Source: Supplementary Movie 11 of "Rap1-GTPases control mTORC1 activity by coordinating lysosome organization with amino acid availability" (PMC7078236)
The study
The authors work in cultured human cells and ask whether the small GTPases Rap1A and Rap1B have a role in how lysosomes are organised and in signalling by the nutrient-responsive kinase mTORC1. They change Rap1 levels or activity and examine lysosomes and the actin cytoskeleton.

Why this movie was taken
It is one of a pair (Movies 11 and 12) comparing actin in live HEK293A cells with and without siRNA depletion of Rap1A+B. From the order of the pair this is probably the control siRNA cell, but the available text does not confirm this. Cells were transfected with siRNA, then with LifeAct-EGFP, and imaged 24-30 h later at 37 °C. Green is LifeAct-EGFP, which labels F-actin; there is no lysosome marker in this channel, and the dark round areas are not identified by the paper. Single panel, one confocal plane, 63x objective. The printed clock runs from 0 to 59 s over 60 frames, about 1 s apart. Scale bar 1 µm.

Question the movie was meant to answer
How do the LifeAct-labelled actin patches in this cell behave over about one minute?

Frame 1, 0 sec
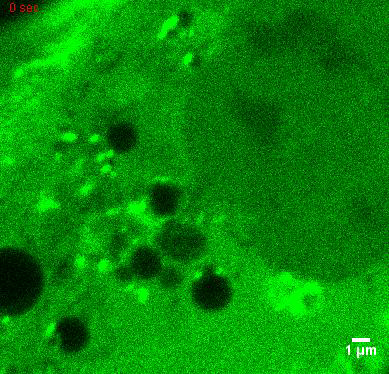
This HEK293A cell keeps F-actin in several pools, and LifeAct-EGFP reports them because it binds filaments, while unbound probe and probe on monomeric actin fill the cytosol as a haze. Near the cell edge, filaments form broad, bright bands, probably cortical bundles. Deeper in, actin is gathered into discrete patches from under a micrometre to about a micrometre across, many lying against rounded compartments that exclude the probe. A larger cluster surrounding a dimmer centre sits just outside the broad, dimmer region that is probably the nucleus.

In other cells, WASH and Arp2/3 build branched actin on endosomes and lysosomes, where polymerisation helps sort cargo, shape and divide membranes, and move or tether organelles. Such patches last only as long as nucleation outpaces severing and disassembly, so their lifetime and motion report that balance. Rap1 is known to influence actin through its effectors, so the movie pair asks whether losing it alters these patches; this cell is probably the control.

At time zero the patches are already assembled, and most touch only one side of a compartment rather than encircling it, which suggests local nucleation. The dark compartments could be swollen endolysosomes, vacuoles or lipid droplets. One frame cannot show whether the patches are turning over.

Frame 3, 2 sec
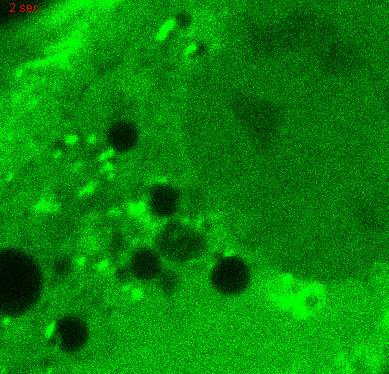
Most actin patches outlast these two seconds, while one compartment makes a fast, directed run. The roughly 2 µm compartment nearest the nuclear border moves about 1.4 µm toward the nucleus, covering more ground in the first second than in the second, while its large neighbours barely shift. This selective movement rules out drift of the cell or stage, and at about 0.7 µm/s it fits motor-driven transport along microtubules, perhaps by dynein, although no motor or track is labelled.

An actin patch remains at the front-facing side of the moving compartment, beside a small, dim satellite, so the compartment is not being pushed by a trailing actin comet. Near the top of the nucleus, another patch and its small compartment move together by about half a micrometre, suggesting physical attachment. Elsewhere, patches persist with small shifts, and one small patch beside a compartment dims, which could mean disassembly or movement out of the confocal plane.

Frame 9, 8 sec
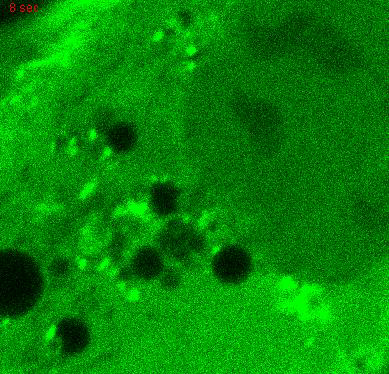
The cell is now dividing and reshaping its actin patches within seconds, showing that they are dynamic assemblies rather than fixed deposits. Near the top of the nucleus, the rod-shaped patch separates into two by about 5 s, and by 8 s its half nearest the small compartment has largely faded. The neighbouring patch separates sooner, into two puncta that move slightly apart. Endosomal actin can assist membrane fission, but without a membrane label the carriers may simply be parting, or filaments being severed.

The actin shell near the lower nuclear border stays nearly closed until about 6 s, then opens into separate clumps by 8 s, and a patch far from the nucleus flattens and fades. An arc beside the dim vacuole brightens around a small compartment, probably by new nucleation. These opposite changes make bleaching an unlikely cause, although movement through the confocal plane remains possible.

The fast-moving compartment slows and drifts along the nuclear border. It loses the patch at its front between 3 and 4 s, while a second patch on its vacuole-facing side brightens from 5 s. Both sites are visible together at 3 s, so actin probably weakened at one and grew at the other, although rolling of the compartment could contribute. Perhaps its motor has disengaged or met resistance.

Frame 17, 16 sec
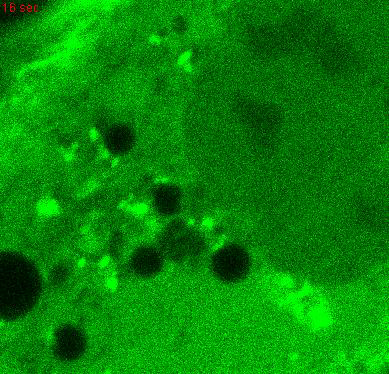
Actin assembly and disassembly now run side by side in the same cytoplasm, so each patch seems to be controlled locally. The patch far from the nucleus that had faded brightens again in place into a compact cluster about a micrometre across, probably by branched nucleation at a site that outlasted its filaments. A nearby elongated patch spreads and fades over the same seconds. The patch on the lowest compartment slides along its side, then drops abruptly to a faint remnant at 15–16 s as the compartment shifts about a third of a micrometre. The compartment stays sharp, which favours disassembly, though the patch could have rotated out of the plane.

Persistent patches also move. One below the dark compartment next to the dim vacuole travels about 1.3 µm to join a row of puncta, covering about half the distance between 11 and 12 s, perhaps carried on a vesicle. Near the top of the nucleus, the two separated puncta come back together by 15–16 s, so that earlier split was probably not a completed fission.

The large cluster at the lower nuclear border dims at one end and builds a bright clump at the other, while the formerly fast compartment stays parked.

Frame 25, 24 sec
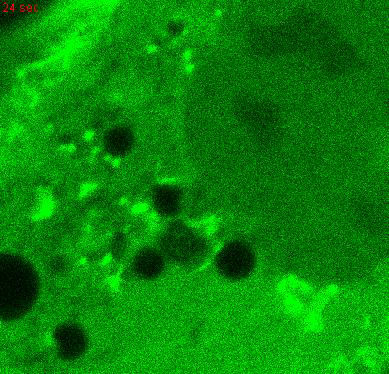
The cell is now remodelling actin from compact patches into lines and open arms, so turnover changes the shape of these assemblies as well as their brightness. Between the dim vacuole and the formerly fast compartment, a thin strand about 1 µm long appears by 18 s, and by 24 s it runs roughly 2 µm along the vacuole's edge to the compartment's surface. It is probably a small filament bundle or membrane-bound actin brought into view edge-on, and movement into the plane could also explain its arrival. The punctum above it spreads into a strand along the same vacuole.

The cluster at the lower nuclear border briefly surrounds a dim centre at 17–21 s, then opens into a V, as though filaments on one side were lost while another arm grew or swung outward.

Fading is reversible: the elongated patch re-brightens almost in place after about 20 s, suggesting renewed nucleation at a lasting site. The pair near the top of the nucleus separates again. A faint patch still marks the lowest compartment's indented side, so some actin or its nucleators may remain there.

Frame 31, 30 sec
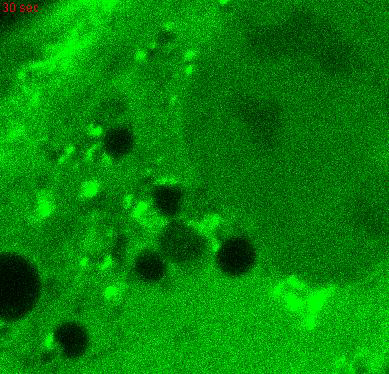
The cell is now returning several patches from lines and arms to compact clusters, so the extended shapes look like brief states of longer-lived actin sites. The strand along the dim vacuole breaks down within about two seconds after 24 s, leaving a punctum where the vacuole meets the formerly fast compartment. Severing or loss of filaments could do this, as could a bundle tilting out of the plane. The elongated patch rounds up almost in place, and the V-shaped cluster thickens at its junction while its outer arm shortens by 30 s.

The lowest compartment rebuilds a bright patch in its indentation at 29–30 s, a second case of actin returning to a lasting site, probably because nucleators stay on the membrane. A flat actin cap persists where another compartment's edge is flattened, so actin may press on or stiffen that membrane, although an unseen neighbour could also shape it. Near the top of the nucleus, the small compartment and its patch again travel together, about 0.7 µm away from the nucleus, strengthening the case for attachment.

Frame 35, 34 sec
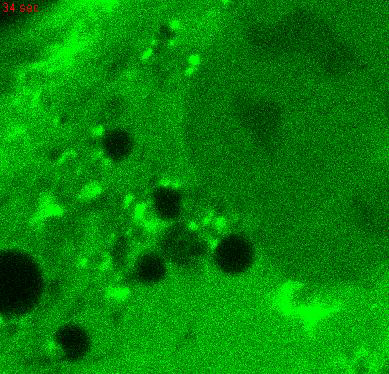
The cell is both consolidating and breaking up its actin, so the return to compact clusters was local and brief. The large cluster at the lower nuclear border thickens from about 32 s: its small arch fills in and joins the former V, making one continuous mass that is concave toward the nucleus. Continued nucleation or filament crosslinking could do this, as could part of the network moving into the plane. In contrast, the actin band along the dim vacuole's nuclear side splits into separate puncta by 32 s and stays split, probably through severing or loss of filaments between lasting sites. The vacuole itself keeps nearly the same size and darkness through 34 s, which makes a large focal shift there less likely.

The patch rebuilt in the lowest compartment's indentation weakens again by 33 s, while the indentation remains. This bright phase therefore lasts only a few seconds, and strong actin is not continuously needed to hold that shape. Farther from the nucleus, the larger patch spreads again into pointed arms while the smaller one lengthens only slightly. The pair near the nucleus's top rejoins at 33 s, further evidence against completed fission.

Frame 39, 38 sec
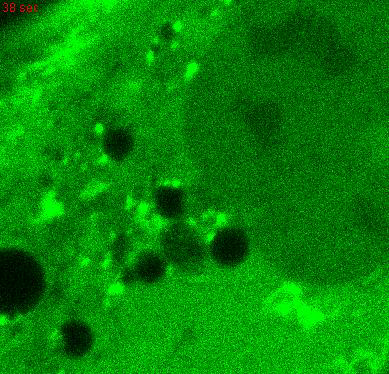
The cell is now thinning and regrouping its actin networks around small dim spaces, so the consolidation at the lower nuclear border was short-lived. The continuous mass there loses its outer arm by 38 s and resolves into two joined lobes, one looping around a dim centre. Local disassembly within the network could do this, perhaps around an unlabelled vesicle, as could tilting through the plane.

Beside the dim vacuole, two separated puncta become linked by a thin arch, so that split was partly reversible. The formerly fast compartment drifts about 0.5 µm toward this group, and the actin between it and the vacuole gathers into a compact streak, which may reflect tethering or simple crowding.

Farther from the nucleus, an arc breaks into faint puncta by 36 s, probably by severing. The two neighbouring patches now diverge: the larger draws its pointed arms in beside a small dim compartment that becomes clearer by 38 s, again placing actin at a membrane contact, while the smaller, elongated patch stretches to about 1.5 µm and dims. That difference favours local control of each site. The pair near the top of the nucleus merges into one rod.

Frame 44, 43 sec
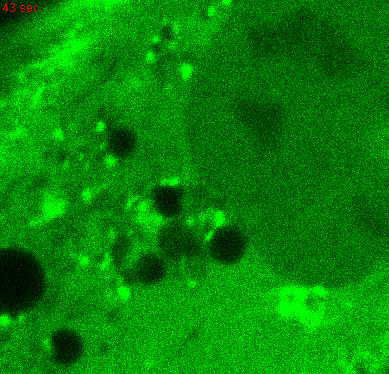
The cell keeps rebuilding actin in place while individual patches condense or move with their compartments. At the lower nuclear border, the two-lobed mass reorganises around 41 s: the lobe farther from the nucleus's lower tip fills into a broad block, and a new arm extends along the nuclear side, so by 43 s actin frames two small dim spaces. Branched nucleation around unlabelled vesicles could do this, as could a tilted network moving through the plane.

The lowest compartment drifts steadily about 0.7 µm away from the nucleus with the weak patch still in its indentation. The patch stays on its leading half, so attachment is likely and an actin comet pushing from behind is not.

Farther from the nucleus, the smaller, elongated patch shrinks to a punctum with a faint tail. A new punctum becomes bright just below the dim vacuole at 41 s, on a faint line of actin along the vacuole's lower edge, perhaps by nucleation on that membrane. A patch below the dark compartment beside the vacuole splits and dims at 42 s, then is bright and compact one second later, which is probably too quick for full disassembly and regrowth; focal movement is likelier. The merged rod near the nucleus's top rounds up without splitting again.

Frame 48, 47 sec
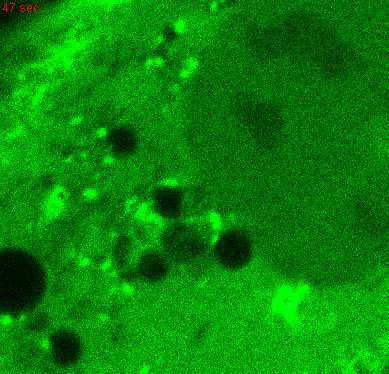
The cell is now condensing its largest actin cluster while losing filaments from the side farthest from the vacuoles. The loop around the wider dim space opens by 44 s and its outer arm shrinks by 46 s, leaving a compact block with a short arm along the nuclear side. Local disassembly fits this best; contraction, or a tilt out of the plane, could contribute.

The formerly fast compartment drifts about 0.4 µm away from the dim vacuole, and the thin actin streak at its edge travels with it. This favours attachment over simple crowding, while the brighter patch beside it stays nearer its place and becomes linked to the streak by 47 s.

Near the top of the nucleus, a patch beside a small compartment regains its brightness by 45 s after dimming for about a second. Recovery that fast could be focal movement rather than new nucleation. The rounded rod lengthens into two touching lobes again, so its merger was not stable. Farther from the nucleus, the larger patch opens around a small dim gap by 47 s, perhaps an unlabelled vesicle. The punctum below the dim vacuole shifts slightly and fades.

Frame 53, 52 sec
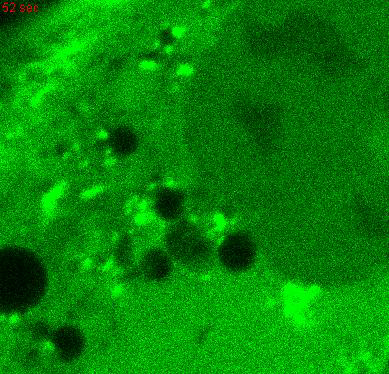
The cell is now drawing one actin patch out into a rod while trimming actin at compartment surfaces. Farther from the nucleus, the smaller patch lengthens from a punctum of about 0.7 µm to a rod of about 1.3 µm without widening, at roughly 0.1 µm/s. A gradual rate at constant width fits a bundle gaining filament length, although a flat patch rotating edge-on could look similar. The larger patch beside it hardly lengthens; it loses its small dim gap and tilts. The two rods keep clearly different directions, so nothing here requires a shared pull or track.

The flat cap seen earlier on one compartment weakens and narrows to a small spot by 51–52 s, yet the membrane beneath stays about as flat. Full cap actin is therefore not needed from second to second to hold that shape. Beside that compartment, the dense band separates into puncta around small dim spaces. The streak at the formerly fast compartment also shortens, leaving the compact patch, so any tether it formed was transient.

The large cluster at the lower nuclear border drifts about 0.5 µm, farther than nearby compartments, yet stays compact: probably transport or cytoplasmic flow, or uneven assembly across it. Near the nucleus's top, two puncta separate briefly and fuse into one rod.

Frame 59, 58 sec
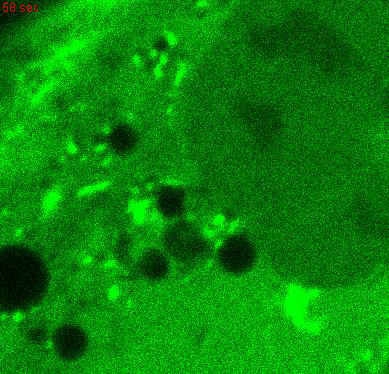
The cell is still renewing and reshaping actin around compartments that barely move. The cap spreads again from a spot into a dim line by 58 s over a membrane that has stayed flat throughout, so cap width and membrane shape do not change together here. The neighbouring puncta regroup into a block, while the patch by the formerly fast compartment branches around small dim spaces.

Farther from the nucleus, the smaller rod continues to lengthen, from about 1.3 to 2 µm at an unchanged width. The steady pace again suggests filament growth along a bundle, while the rod beside it shortens from about 1.9 to 1.3 µm. Opposite changes in neighbours point to local control. A faint punctum nearby brightens from 55 s, probably by nucleation.

Near the nucleus's top, the fused rod splits again at 54 s; one part moves away and the other links to a third punctum by 58 s, so even this rod was unstable. The older patch beside the nucleus draws out into a short rod over the same seconds. The large cluster hollows into a C from about 54 s, probably through local filament loss plus growth at one end. Across the minute, actin sites often outlast the shapes their filaments take.

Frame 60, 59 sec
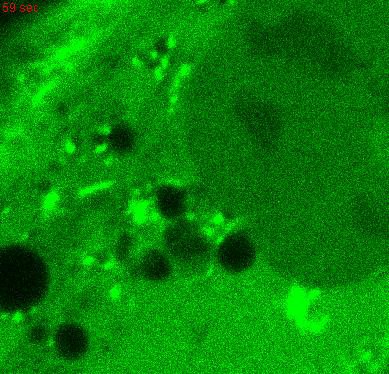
The cell ends the minute still rearranging actin at long-lived sites. Beside the top of the nucleus, a short rod becomes a beaded line almost twice as long within one second, reaching toward a faint punctum already there. That gain of at least 1 µm is fast for ordinary filament growth, about ten times the pace of the rod lengthening farther from the nucleus, so existing filaments were more probably stretched, joined or tilted into the plane. Other patches keep about the same contrast over that second, so a focal shift of the whole field is unlikely, though a local tilt remains possible.

The large cluster at the lower nuclear border keeps its C shape, with its far arm slightly fuller, and the cap over the flattened membrane persists. The rod farther from the nucleus has reached about 2.2 µm.

Over the minute, most patches persist while changing shape within seconds, and some move with compartments, suggesting lasting nucleation sites with rapid local turnover. Whether Rap1 controls this needs the paired movie.

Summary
This HEK293A cell keeps F-actin in cortical bundles, which largely hold their overall arrangement for the minute, and in deeper patches that change shape within seconds. Many patches touch one side of rounded, probe-excluding compartments. In other cells, Arp2/3-driven actin on endosomes helps shape and divide membranes alongside microtubule motors (PMC8047104), and similar nucleation probably operates here. One compartment ran about 1.4 µm toward the nucleus by 2 s, probably on microtubules, then stayed near the nuclear border. An elongated patch faded by 16 s, re-brightened after 20 s, rounded up by 30 s, dimmed and stretched by 38 s, shrank to a punctum by 45 s and became a thin rod about 2.2 µm long by 59 s, its centre staying within about half a micrometre. The cluster below the nucleus passed from a shell around a dim centre to a continuous mass (34 s), a compact block (47 s) and a C (59 s). Local assembly and disassembly fit these opposing changes, although movement through the single confocal plane must explain some of them.

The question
The cell's actin patches are dynamic but often long-lived: they split, rejoin, spread, condense, fade and re-brighten within seconds, while many sites remain for the whole minute. The frames at 0, 16, 34, 47 and 59 s show this for the elongated patch and the cluster below the nucleus. Some patches move with compartments, most clearly at 24–30 s and 38–43 s, while other compartments barely move. The movie clearly answers how the patches behave in this plane, but only partly shows why, because LifeAct brightness cannot separate filament turnover from focal movement. It cannot show Rap1 dependence: it is one cell, only probably the control, and needs the paired movie.

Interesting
First, an actin cap sits on a flattened compartment membrane, yet the two do not change together. The cap lost about a third of its signal between 44 and 52 s and narrowed to a spot, then spread into a dim line by 58 s, while the membrane stayed about as flat. Actin may have helped set the shape, but the remaining actin, membrane tension or an unseen neighbour could hold it. Confidence is moderate that shape outlasts the strong cap, and low for any cause. Fast volumetric imaging with a membrane marker and Arp2/3 inhibition would test it.

Second, the compartment that ran at 0–2 s carried actin on its front-facing side, which argues against a comet pushing from behind. That patch was lost by 4 s as the run slowed, and one on its vacuole-facing side brightened. Actin might help it dock or brake. The run is clear, but that role is a guess. Labelled microtubules, dynein inhibition and brief latrunculin treatment would test it.

Third, the elongated patch repeatedly changed shape near one place, suggesting that nucleators outlast their filaments. From 47 to 59 s it grew from a punctum into a rod at about 0.12 µm/s without widening, which looks like a bundle gaining filament length, while its neighbour shortened after 52 s. Confidence is moderate. Imaging tagged WASH, Arp2/3 or formins with LifeAct, plus photobleaching labelled actin, would test this. Lysosome, endosome and lipid-droplet markers should identify the compartments in each test.

